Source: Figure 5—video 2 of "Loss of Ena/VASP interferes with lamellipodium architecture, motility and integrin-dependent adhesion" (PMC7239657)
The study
The authors use CRISPR/Cas9 to remove the three Ena/VASP family proteins (Evl, VASP and Mena), which can elongate actin filaments, from mouse cell lines. They then test what these proteins do in cell protrusion, migration and adhesion.

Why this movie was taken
It is a FRAP (fluorescence recovery after photobleaching) experiment on lamellipodia, the thin sheet-like protrusions at the cell edge. Two panels are shown side by side: left, a wild-type B16-F1 mouse melanoma cell; right, an EVM-KO cell, a B16-F1 derivative lacking Evl, VASP and Mena. Both express EGFP-β-actin (grey; brighter means more labelled actin) and sit on laminin. A region of the lamellipodium is bleached with a 405 nm laser. Imaging is epifluorescence with a 100x objective, one frame every 1.5 s. The printed clock runs from -9.0 s to 70.5 s, with bleaching set to 0 s. Scale bar 3 µm.

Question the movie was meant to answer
After bleaching, where and how fast does actin fluorescence return in the lamellipodium, and how do the two cell types compare?

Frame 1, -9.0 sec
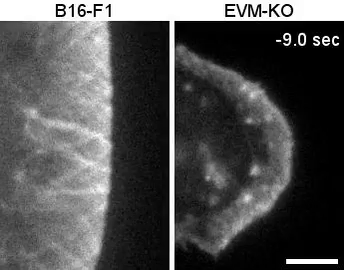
Each cell pushes its front forward with a lamellipodium, a thin sheet of actin network behind the plasma membrane. From other work, the Arp2/3 complex branches this network, with fast-growing barbed ends facing the membrane. Monomers add there, the polymer flows rearward relative to the tip, and disassembly deeper in returns subunits for reuse. Ena/VASP proteins sit at the tip, where they speed elongation, shield ends from capping and help gather filaments into bundles called microspikes.

Bleaching will darken the EGFP-actin already in the filaments without removing them, so returning signal will mark newly added subunits and show where, and how fast, the network assembles.

Both networks are still unbleached. The wild-type cell holds a deep actin sheet, densest toward its edge, with several oblique microspikes running about 3–5 µm inward from the membrane. The EVM-KO cell still builds a continuous lamellipodium, so this protrusion does not strictly require Ena/VASP, but its actin forms a narrower band, roughly 1.5–2 µm deep, without clear microspikes. Actin puncta behind and within the band may be endocytic or adhesion-related. Absolute brightness cannot be compared, since expression and display scaling may differ, and a single frame cannot reveal assembly rate.

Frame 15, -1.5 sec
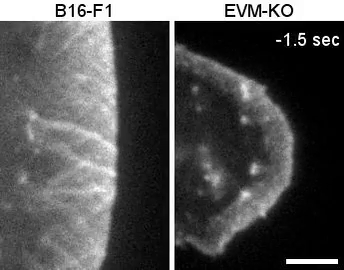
The wild-type cell is protruding by adding actin at its front. The edge advances about 0.3 µm in 7.5 s, roughly 2.5 µm/min, while the inner end of the most prominent microspike stays almost fixed relative to the substrate. Its tip keeps up with the membrane, so the bundle has probably lengthened by monomer addition at the tip, with little of that growth lost to rearward slippage. The two upper microspike tips also drift 0.2–0.4 µm sideways along the edge, as expected when a tilted bundle elongates against an advancing membrane. A fainter tip on their far side slides the opposite way and meets the lowest microspike, so oppositely tilted bundles are being carried toward one another.

The EVM-KO edge gains little net ground, apart from a small point forming beside a brightening actin patch, possibly a local fold or ruffle. Its band keeps its depth and stays without clear microspikes. That does not mean assembly has stopped: polymerization could be balanced by rearward flow and disassembly, which unbleached actin cannot readily separate. One cell per genotype cannot establish a difference in protrusion speed. Neither network has been bleached yet.

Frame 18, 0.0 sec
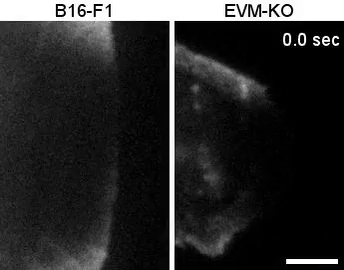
The laser has erased the fluorescence history of both networks without evidently dismantling them. The wild-type cell loses signal from its sheet and microspikes along most of the visible front, yet its margin keeps its outline. The filaments are presumably still there but dark, as collapse within 1.5 s would probably have deformed the edge. In the EVM-KO cell, the convex front and its nearby puncta go dark, while the flanks and some deeper puncta keep reduced signal.

Neither cell yet shows new assembly. Along the lower part of the wild-type front a faint signal remains, but it is a haze about 1 µm or more deep that strengthens toward the unbleached flank and has no peak at the membrane. Old filaments that escaped full bleaching there explain it best. Where the bleach is complete, the membrane shows no rim, and neither does the EVM-KO front. That gives a clean zero for recovery along most of both fronts, except where this leftover signal could inflate a later band.

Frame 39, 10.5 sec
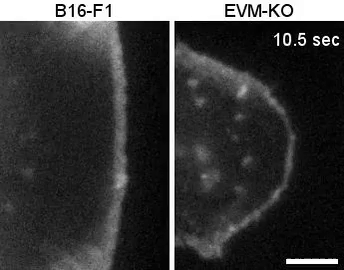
Both networks are assembling at the membrane. Each dark front gains a thin actin rim by 1.5 s, which brightens and widens inward while the bleached sheet behind stays dark. In the wild-type cell the rim appears even where bleaching was complete, so it is new polymer, unlike the leftover haze near the lower flank. Uniform monomer diffusion would not leave this sharp strip, so labelled subunits are probably joining barbed ends at the tip and moving inward as more add in front.

By 10.5 s the wild-type band is about 0.7 µm deep, against roughly 0.4–0.5 µm in the EVM-KO cell; optical blur inflates both. The wild-type edge has advanced about 0.5 µm, so most of its growth became protrusion. The EVM-KO edge barely moved, so much of its slower assembly apparently became rearward flow, as suspected earlier. Loss of Ena/VASP-driven elongation could explain this, but this is one cell each.

The wild-type microspikes outlive the bleach and refill from their tips. Two bright spots, about 0.6 µm apart beside the former tips of the two lower microspikes, close up into one knot by about 9 s, so those bundles have probably fused. The upper microspike's edge bump persists and keeps sliding toward them. EVM-KO puncta reappear behind the front from about 3 s, suggesting separate local actin turnover.

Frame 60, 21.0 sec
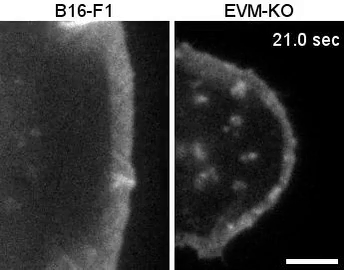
Both cells keep building actin at the membrane, and the wild-type network grows about three times as fast. Its new band deepens from about 0.7 to 1.3 µm, roughly 3.4 µm/min, as the edge gains about 0.4 µm and the inner boundary slips back about 0.2 µm, so most growth still becomes protrusion. The EVM-KO band reaches about 0.6–0.7 µm with almost no edge advance, roughly 1 µm/min, and its growth still appears mainly as rearward flow. Older network behind both bands stays dark, which argues against extensive subunit exchange there.

The wild-type knot is now clearly a microspike: its labelled segment lengthens with the band, as expected for tip elongation. By 19.5 s a fainter oblique strand trails from the edge bump of the upper microspike, whose tip has slid to within about 0.75 µm of the main one. It is therefore an older bundle being carried toward its neighbour. Behind the upper, unbleached flank, about 2 µm from the front, a very bright arc builds up at the limit of the view, probably a ruffle or fold in the sheet.

The EVM-KO band becomes beaded but forms no clear bundles. Those beads may be local dense assembly, and they show that losing Ena/VASP does not prevent actin from concentrating.

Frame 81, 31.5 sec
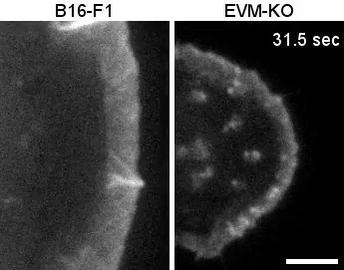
Both networks continue to assemble at the membrane, but the wild-type cell now divides its growth about evenly between protrusion and rearward flow. Its labelled band deepens from about 1.3 to 1.9 µm, roughly 3.5 µm/min, with the edge gaining and the inner boundary slipping back about 0.3 µm each. Membrane tension may be rising or coupling to adhesions weakening, though a normal fluctuation is equally possible.

The sliding tip of the upper microspike reaches the main one at about 23–26 s, and the two bumps become one. This is tip-first fusion: the shafts stay separate further in, as the oblique strand, like a zipper closing from the membrane inward, as described in fibroblasts [PMC7296148]. The fused bundle then elongates faster than the surrounding sheet; its tip advances about 0.5 µm and now projects beyond the membrane on either side. Ena/VASP clustered at the tip could sustain this, but it is not labelled here.

The EVM-KO band reaches only about 1 µm, still mostly through rearward flow. Beads along its lower flank stretch into short oblique ribs, which may be dense network or small folds carried inward rather than microspikes. A faint, thin process begins to extend beyond its upper shoulder, resembling a filopodium. Several inner puncta fade or change shape, consistent with separate actin turnover.

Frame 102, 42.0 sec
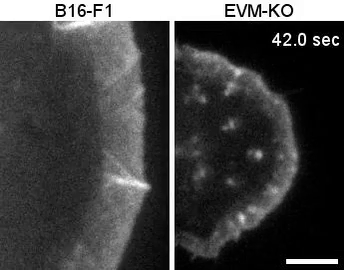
The wild-type cell keeps assembling actin at the membrane, with further tilted bundles now visible in the upper sheet. Its labelled band deepens from about 1.9 to 2.6 µm, roughly 3.5 µm/min, with the edge gaining about 0.3 µm and the inner boundary slipping back about 0.4 µm, so rearward flow now takes slightly the larger share. Two small edge bumps in the upper sheet have faint oblique ribs running inward, probably microspikes regrowing or newly forming; the outer one slides about 0.6 µm away from the main microspike, as its opposite tilt predicts.

The main microspike becomes straighter and extends its tip by about 0.4 µm, sliding slightly sideways along the edge. Its oblique neighbour now joins well behind the tip, further back than before, as expected when bundles fused at the membrane elongate ahead of their fork.

The EVM-KO band reaches about 1.2 µm with little edge advance, and a bead within it drifts inward, supporting slower assembly dissipated as rearward flow. Its lower-flank ribs condense into beads rather than becoming bundles. The thin process at its upper shoulder lengthens to about 1.2 µm. From other work, B16-F1 cells without Ena/VASP virtually lack microspikes yet can still be made to form filopodia [PMC10047565]. Inner puncta brighten or fade independently, so their actin turns over separately.

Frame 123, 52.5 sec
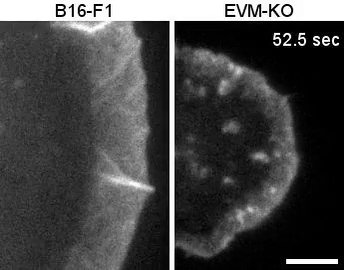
The wild-type network keeps assembling at about 3–3.5 µm/min, but rearward flow now takes about two thirds of it. The labelled band deepens from about 2.6 to 3.1 µm, with the edge gaining roughly 0.2 µm and the inner boundary slipping back about 0.4 µm. Elongation thus seems steady while the conversion of growth into protrusion falls, consistent with rising membrane resistance or weaker coupling to adhesions.

The main microspike still outruns the sheet slightly, and its fork recedes farther from the tip, supporting fusion followed by tip growth. In the upper sheet, an oblique rib lengthens inward while its edge bump slides sideways, as a tilted growing bundle should. Another bump sharpens nearer the main microspike. The bright arc behind the upper flank sharpens into a pointed fold, so the sheet there is probably buckling or ruffling.

The EVM-KO band reaches about 1.4 µm, close to its unbleached depth, so newly assembled actin has nearly replaced the old band. The filopodium-like process at its upper shoulder shortens to a small point as the shoulder advances slightly, while growth elsewhere remains mainly retrograde. One lower-flank bead hardly moves, so it may be anchored rather than riding this flow.

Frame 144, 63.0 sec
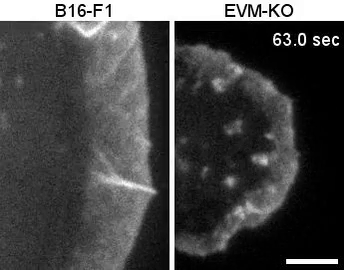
The wild-type cell keeps adding actin at its front, but the labelled sheet now deepens more slowly, from about 3.1 to 3.5 µm, or a little over 2 µm/min, and most of that is rearward flow. The edge gains only about 0.1 µm while the inner boundary slips back roughly 0.2 µm. The main microspike still lengthens at about 3.3 µm/min: its labelled base moves inward almost 0.5 µm while its tip barely advances. Its flow therefore exceeds the retreat of the sheet's inner boundary, which suggests that disassembly is beginning to trim the oldest labelled sheet, though that fading boundary is harder to locate. In the upper sheet, a small edge bump slides about 0.75 µm toward that microspike, probably carried by a tilted growing bundle.

The EVM-KO band stays near 1.5 µm along its front, its unbleached depth. Disassembly at its rear probably now balances new assembly; growth need not have stopped, but band depth no longer measures its rate. The shoulder's point broadens into a corner, and the lower-flank beads join into a curved ridge, perhaps a fold. Two inner puncta brighten as fainter neighbours fade, again indicating separate turnover.

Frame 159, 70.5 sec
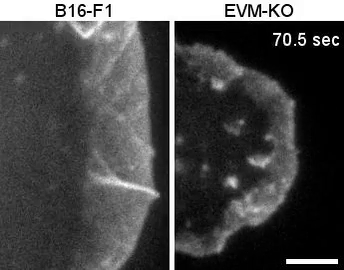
The wild-type cell is still growing its network from the membrane, but the labelled sheet deepens only slightly, to about 3.7 µm on average, with its inner boundary fading. The main microspike's labelled segment lengthens by about 0.4 µm: its base slips back about 0.2 µm, while its tip gains slightly less and drifts sideways, leaving the shaft gently curved. Probably its tip slides along the membrane while older filaments stay held in the sheet. The sliding edge bump now sits at the outer end of a long, faint oblique strand, which supports its reading as a tilted bundle's tip. Strands of opposite tilt cross in the upper sheet, and the pointed bright fold persists behind the upper flank.

The EVM-KO band stays near 1.5 µm, its apparent steady state, while the lower-flank ridges broaden into a folded patch, perhaps ruffling. One inner punctum lengthens and another brightens.

From 10.5 to 52.5 s, both bands deepen from the tip inward at about 3.5 µm/min in wild type and 1.3 µm/min in EVM-KO, a 2.5- to 3-fold difference. Later, depth no longer reports assembly well, although the wild-type microspike still lengthens at about 3 µm/min. Ena/VASP loss thus fits slower elongation and missing microspikes, though from one cell each.

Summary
Both cells drive a lamellipodium by adding actin monomers to filaments at the membrane. New growth becomes either protrusion or rearward flow, and disassembly at the rear limits how deep the network gets. Bleaching at 0 s darkened existing filaments without evidently dismantling them, so returning EGFP-actin marked new assembly, apart from incompletely bleached signal near the lower wild-type flank.

Both fronts regained a thin rim within 1.5 s. The wild-type band deepened to about 1.9 µm at 31.5 s and 3.1 µm at 52.5 s, then more slowly to about 3.7 µm at 70.5 s. Its edge advanced about 2 µm in total, but rearward flow took a growing share. Three microspikes present before bleaching survived it, refilled from their tips and fused at the edge into one bundle, which projected beyond the sheet. A very bright fold, probably a ruffle, built up behind the upper flank from about 15–20 s.

The EVM-KO band reached about 1 µm at 31.5 s and 1.4 µm at 52.5 s, then levelled near its unbleached depth of about 1.5 µm, probably because disassembly balanced growth. Its front advanced only about 0.3 µm, more at its upper shoulder, and formed no clear microspikes. It did extend one faint, filopodium-like process about 1.2 µm long, from about 30 to 50 s, and its beads, ridges and inner puncta remained dynamic.

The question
Actin fluorescence returns first at the leading membrane in both cells, then spreads inward as a band. Older network stays dark apart from a slow, diffuse rise, part of which is probably soluble actin; in bleached B16-F1 lamellipodia monomers return within about 6 s, while new polymer forms only at the tip [PMC2652108]. Between 10.5 and 52.5 s the bands deepen at about 3.5 µm/min in wild type and 1.3 µm/min in the EVM-KO cell. Frames at 1.5, 10.5 and 31.5 s show the tip origin and speed difference; 52.5 and 70.5 s show further wild-type growth and the EVM-KO plateau.

The movie answers clearly where recovery occurs and how these two cells compare, but only partly how the genotypes compare. It shows one cell each, and brightness is not comparable. Slower assembly fits loss of Ena/VASP-driven elongation but does not prove that mechanism. The study's fascin and LifeAct movies also show microspikes in wild-type cells, none clear in EVM-KO cells, and their return with VASP, which supports the microspike part.

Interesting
1. The wild-type cell keeps a similar assembly rate while protrusion slows: its edge gains about 1.3 µm by 31.5 s but only 0.7 µm afterwards, while the main microspike lengthens at about 3 µm/min to the end. Membrane resistance may rise, or adhesion coupling weaken. I am fairly sure of the shift, not its cause. Imaging paxillin while changing membrane tension or laminin density would test it.

2. The wild-type microspikes converge and fuse across the bleach. The two lower tips merge by about 9 s, and the upper one, whose edge bump can be followed from before bleaching, joins at about 23–26 s. The fork then recedes as the fused bundle grows ahead of it. Opposite tilts probably carry the tips together. I am fairly confident of the fusion, less so of its cause; labelled VASP and fascin, with unbleached controls, would show whether tip complexes merge.

3. EVM-KO inner puncta reappear from about 3 s, then brighten, fade and elongate independently of the front. They could be endocytic, adhesion-related or small ventral actin assemblies. Separate turnover seems likely; identity is unknown. Clathrin, paxillin and cortactin markers under TIRF, plus Arp2/3 inhibition, would distinguish them.

